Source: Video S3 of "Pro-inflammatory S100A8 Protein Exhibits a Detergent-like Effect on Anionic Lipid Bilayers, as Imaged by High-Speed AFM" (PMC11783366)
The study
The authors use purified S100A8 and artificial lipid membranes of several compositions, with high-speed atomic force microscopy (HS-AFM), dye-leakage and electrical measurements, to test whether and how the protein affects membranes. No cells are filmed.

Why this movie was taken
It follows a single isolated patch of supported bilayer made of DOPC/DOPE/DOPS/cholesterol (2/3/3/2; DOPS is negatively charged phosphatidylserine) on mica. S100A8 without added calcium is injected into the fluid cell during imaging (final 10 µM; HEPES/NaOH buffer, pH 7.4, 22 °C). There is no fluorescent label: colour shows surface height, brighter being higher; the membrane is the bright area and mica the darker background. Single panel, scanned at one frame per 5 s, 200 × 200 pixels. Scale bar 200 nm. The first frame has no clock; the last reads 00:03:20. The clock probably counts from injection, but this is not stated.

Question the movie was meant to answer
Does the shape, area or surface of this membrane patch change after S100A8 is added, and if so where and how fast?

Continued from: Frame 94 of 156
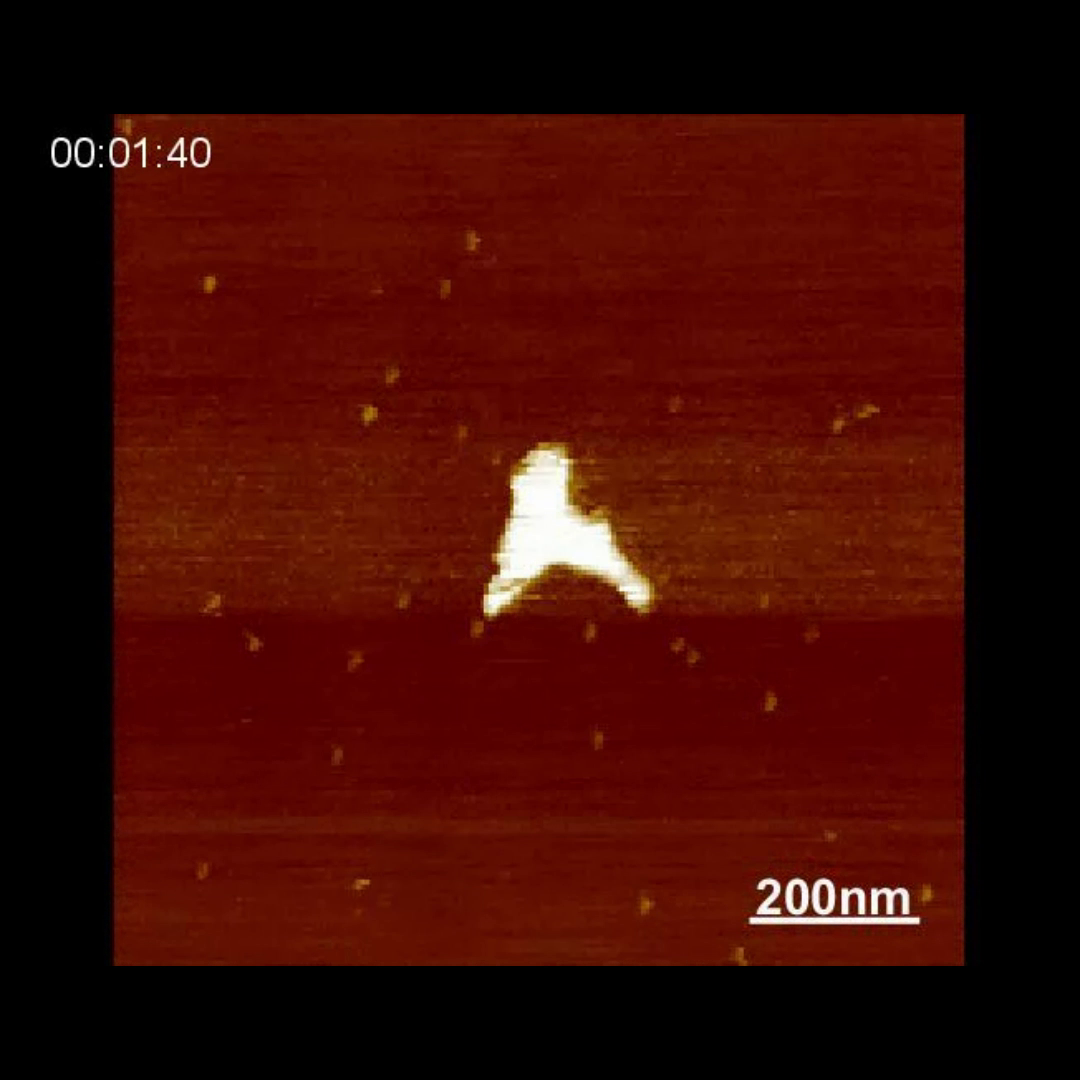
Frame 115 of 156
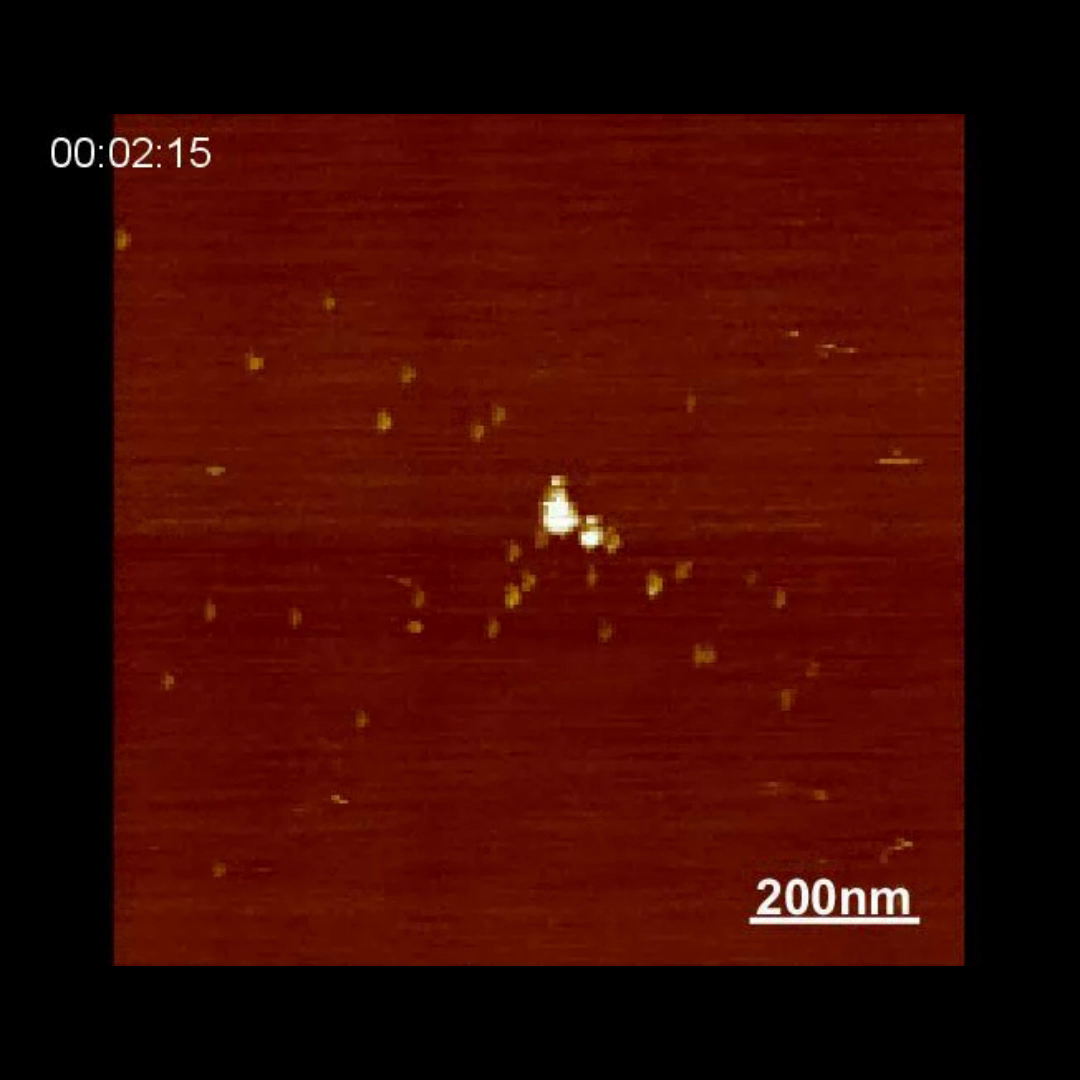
S100A8 is probably finishing off the membrane, and edge loss now cuts the patch into pieces. Over 35 s more than four-fifths of the remaining area disappears, leaving one island of about 45 by 65 nm and a smaller one beside it.

The narrow arms fail first, since they can be eroded from both sides. The right arm is severed within 5 s, stranding its tip, and the left arm thins and is gone by 1:55. The compact body then shrinks more slowly until 2:05, when it still spans about 100 nm, before breaking up by 2:15.

Low particles stay fixed along the former left arm, and the stranded right tip dwindles to a similar particle. The ground the patch has vacated carries about three times as many particles per area as mica outside it, so the retreating sheet leaves material behind or uncovers what lay beneath. I left pinning and edge-bound protein equally open as reasons the arms resisted rounding; these fixed remnants now favour pinning. They could be residual lipid, protein-lipid complexes or uncovered adsorbates, and cover only about 2% of the original footprint, so most lipid has probably left the surface. Tip scraping of thin necks may contribute.

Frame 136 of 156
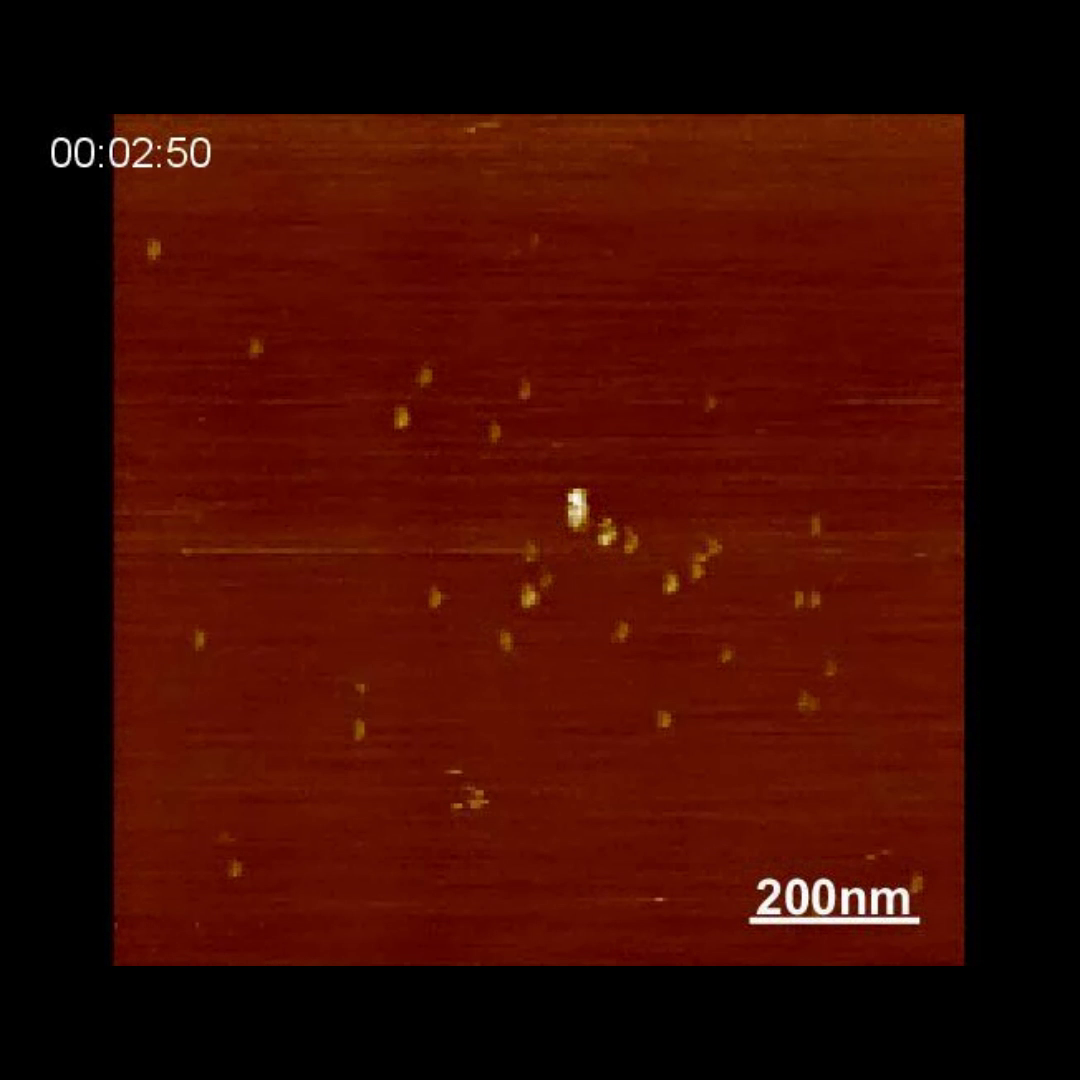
S100A8 has probably left almost no bilayer to dissolve, and the last fragments now erode slowly. Over 35 s the main island shrinks from about 45 by 65 nm to 25 by 45 nm, and its smaller neighbour sinks to nearly the height of the particles on mica, mostly within the first 10 s. Each edge of the island retreats only about 0.3 nm per second, well below the rim average of about 1 before. A freely exposed rim this small should not slow down, so the remnants are probably pinned to mica or are compact lipid-protein aggregates rather than flat bilayer. Tip broadening makes their true size uncertain.

The low particles along the former left arm keep their places relative to the island, again favouring pinning. Other specks appear as broken streaks and vanish between scans, so my reading of mica particles as mostly fixed adsorbates was incomplete. These mobile ones could be S100A8 or released complexes landing weakly. Particle numbers stay level both on the former footprint and outside it, consistent with most lipid having gone into solution.

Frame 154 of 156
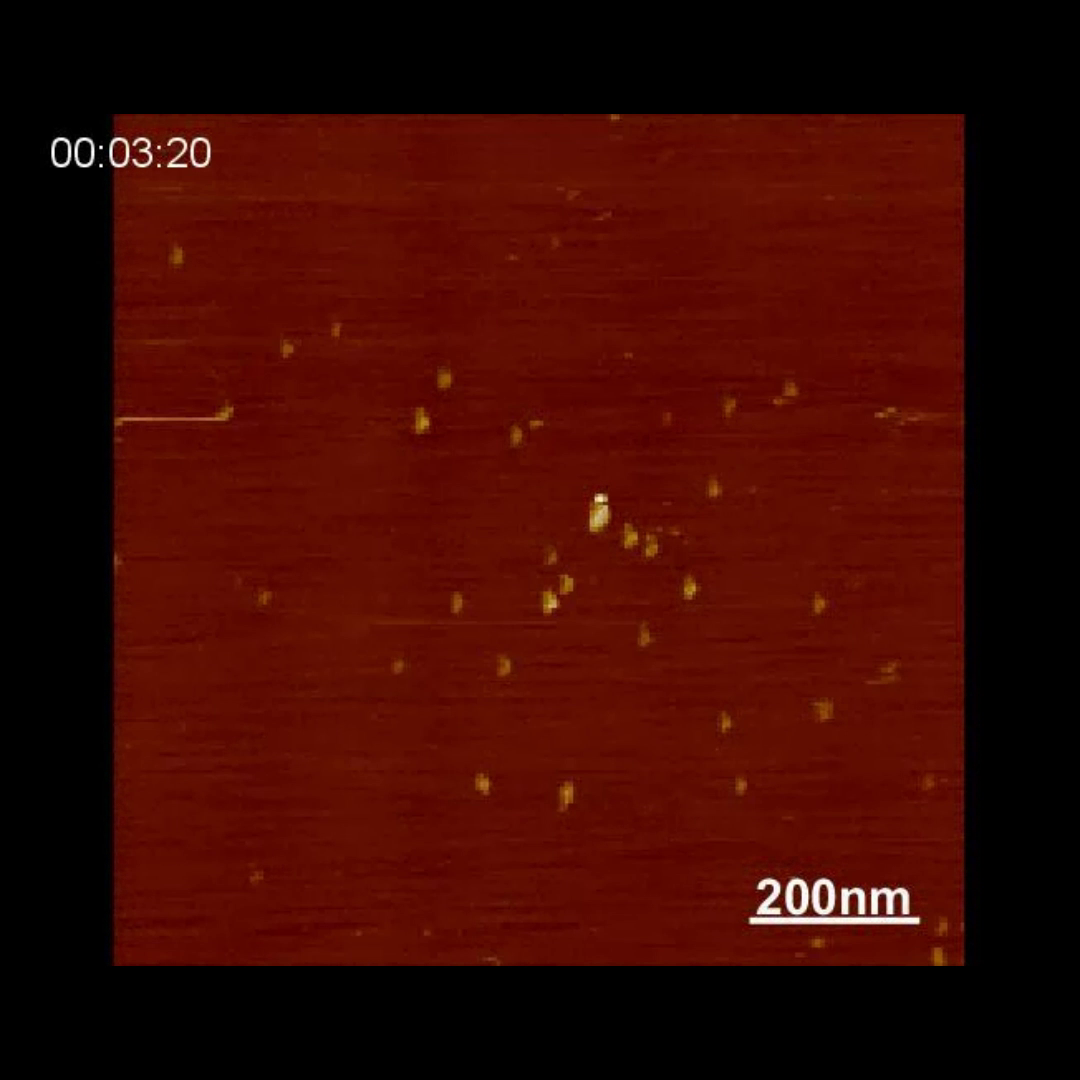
S100A8-associated dissolution has essentially run to its end: there is almost no membrane left, and over these last 30 s the main remnant barely changes. It stays about 20 to 25 by 45 nm and moves only with stage drift, though it scans less tall in the last scan, a dip that one earlier scan also showed and that did not last. I described it as still eroding slowly; a plateau is now the better reading, and favours a pinned or compact lipid-protein aggregate over a small open bilayer.

Several low particles near it keep their relative positions, but others hop. The lowest one along the former left arm shifts about 50 nm in one scan, or is replaced, so not all those remnants were fixed. A close pair on the mica rearranges, then leaves one visible particle. These weakly held particles could be protein, lipid complexes or both, possibly nudged by the tip.

Only a sparse scatter of particles remains where the patch lay, and none builds up on the surrounding mica, so most lipid probably went into solution. Loss ran from the rim inward, beginning within about 10 s of the clock's start and nearly complete by 2:15; only a protein-free control of this same membrane could exclude a tip contribution.

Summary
A supported bilayer is a fluid sheet, most vulnerable where strained rim lipids meet water. Before the clock appears (about 55 s of scans), the phosphatidylserine-containing patch stays intact, about 480 by 460 nm, with blunt corners suggesting pinning to mica. At 0:05, just after the probable S100A8 injection, it is still whole. By 0:10 its rim has become scalloped, and lipid is then lost inward from the edge. The sheet spans about 410 by 400 nm at 0:25, 305 by 290 nm at 1:05 and 200 by 205 nm at 1:40. The site of fastest loss shifts around the rim, and narrow arms are eroded and severed before the compact body breaks up. By 2:15 one small island and fragments remain, and a remnant up to 45 nm long persists to the end. S100A8 probably inserts at the rim and carries lipid into solution, much as a membrane-active peptide erodes patch boundaries (PMC12735085), but neither binding nor release is seen directly.

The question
Yes: shape and area change drastically, from the rim inward. The patch is intact in frames 1 to 31 and at 0:05 (frame 37). Its edge is scalloped by 0:10 (frame 40), and it has almost disappeared by 2:15 (frame 115). Averaged around the rim, the edge retreats about 2 nm per second for the first 15 s or so, then about 1 until near 2:00. The surface changes too: a higher scan level spreads from about a tenth of the membrane at 0:10 to nearly all of it by 1:40, but it cannot be read as protein.

The movie answers where and how fast clearly, but cause only partly. Injection time is inferred, though the companion DOPC/cholesterol movie shows the same jolt as its clock starts. That zwitterionic patch shrinks a few percent before its clock starts and about a tenth in the two minutes after, so scanning alone may erode lipid slowly, far less than the near-total loss here. It differs in lipid and patch size, and in the present movie the jolt sharpened the imaging, so tip force may have changed. A protein-free control of this membrane is still needed. Pixels of about 5 nm and height-baseline swings (frames 34 and 52) could hide small pores or thin protein layers, so the apparently hole-free interior does not exclude pore formation.

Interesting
First, after a faster start, edge retreat stays roughly steady while the patch shrinks, so loss may be limited by reactions at exposed rim lipids rather than by patch area. Confidence is moderate. Patches of different sizes, several S100A8 concentrations and hole-free continuous bilayers would test this; rim attack predicts that continuous sheets resist.

Second, spurs and arms persist against line tension, and the vacated ground ends with about three times as many small particles per area as the mica around it, covering only some 2% of the footprint. Most stay fixed, though some move. Pinning to mica, edge-bound protein or both could slow rounding, and the particles may be residues or uncovered adsorbates. Confidence is low to moderate. Polymer-cushioned bilayers would reduce pinning, while labelled S100A8 would show edge binding.

Third, the two-level height jumps confined to the membrane cover about 40% of it by 0:25, nearly vanish at 0:30, return over a third at 0:40 and then fill the remnant by 1:40 rather than dying away. Loosely bound protein or a softened bilayer sticking to the tip could cause this. Confidence is low, because whole-line boundaries also suit a change in the tip. Force mapping and varied tapping force, with and without S100A8, would separate these.

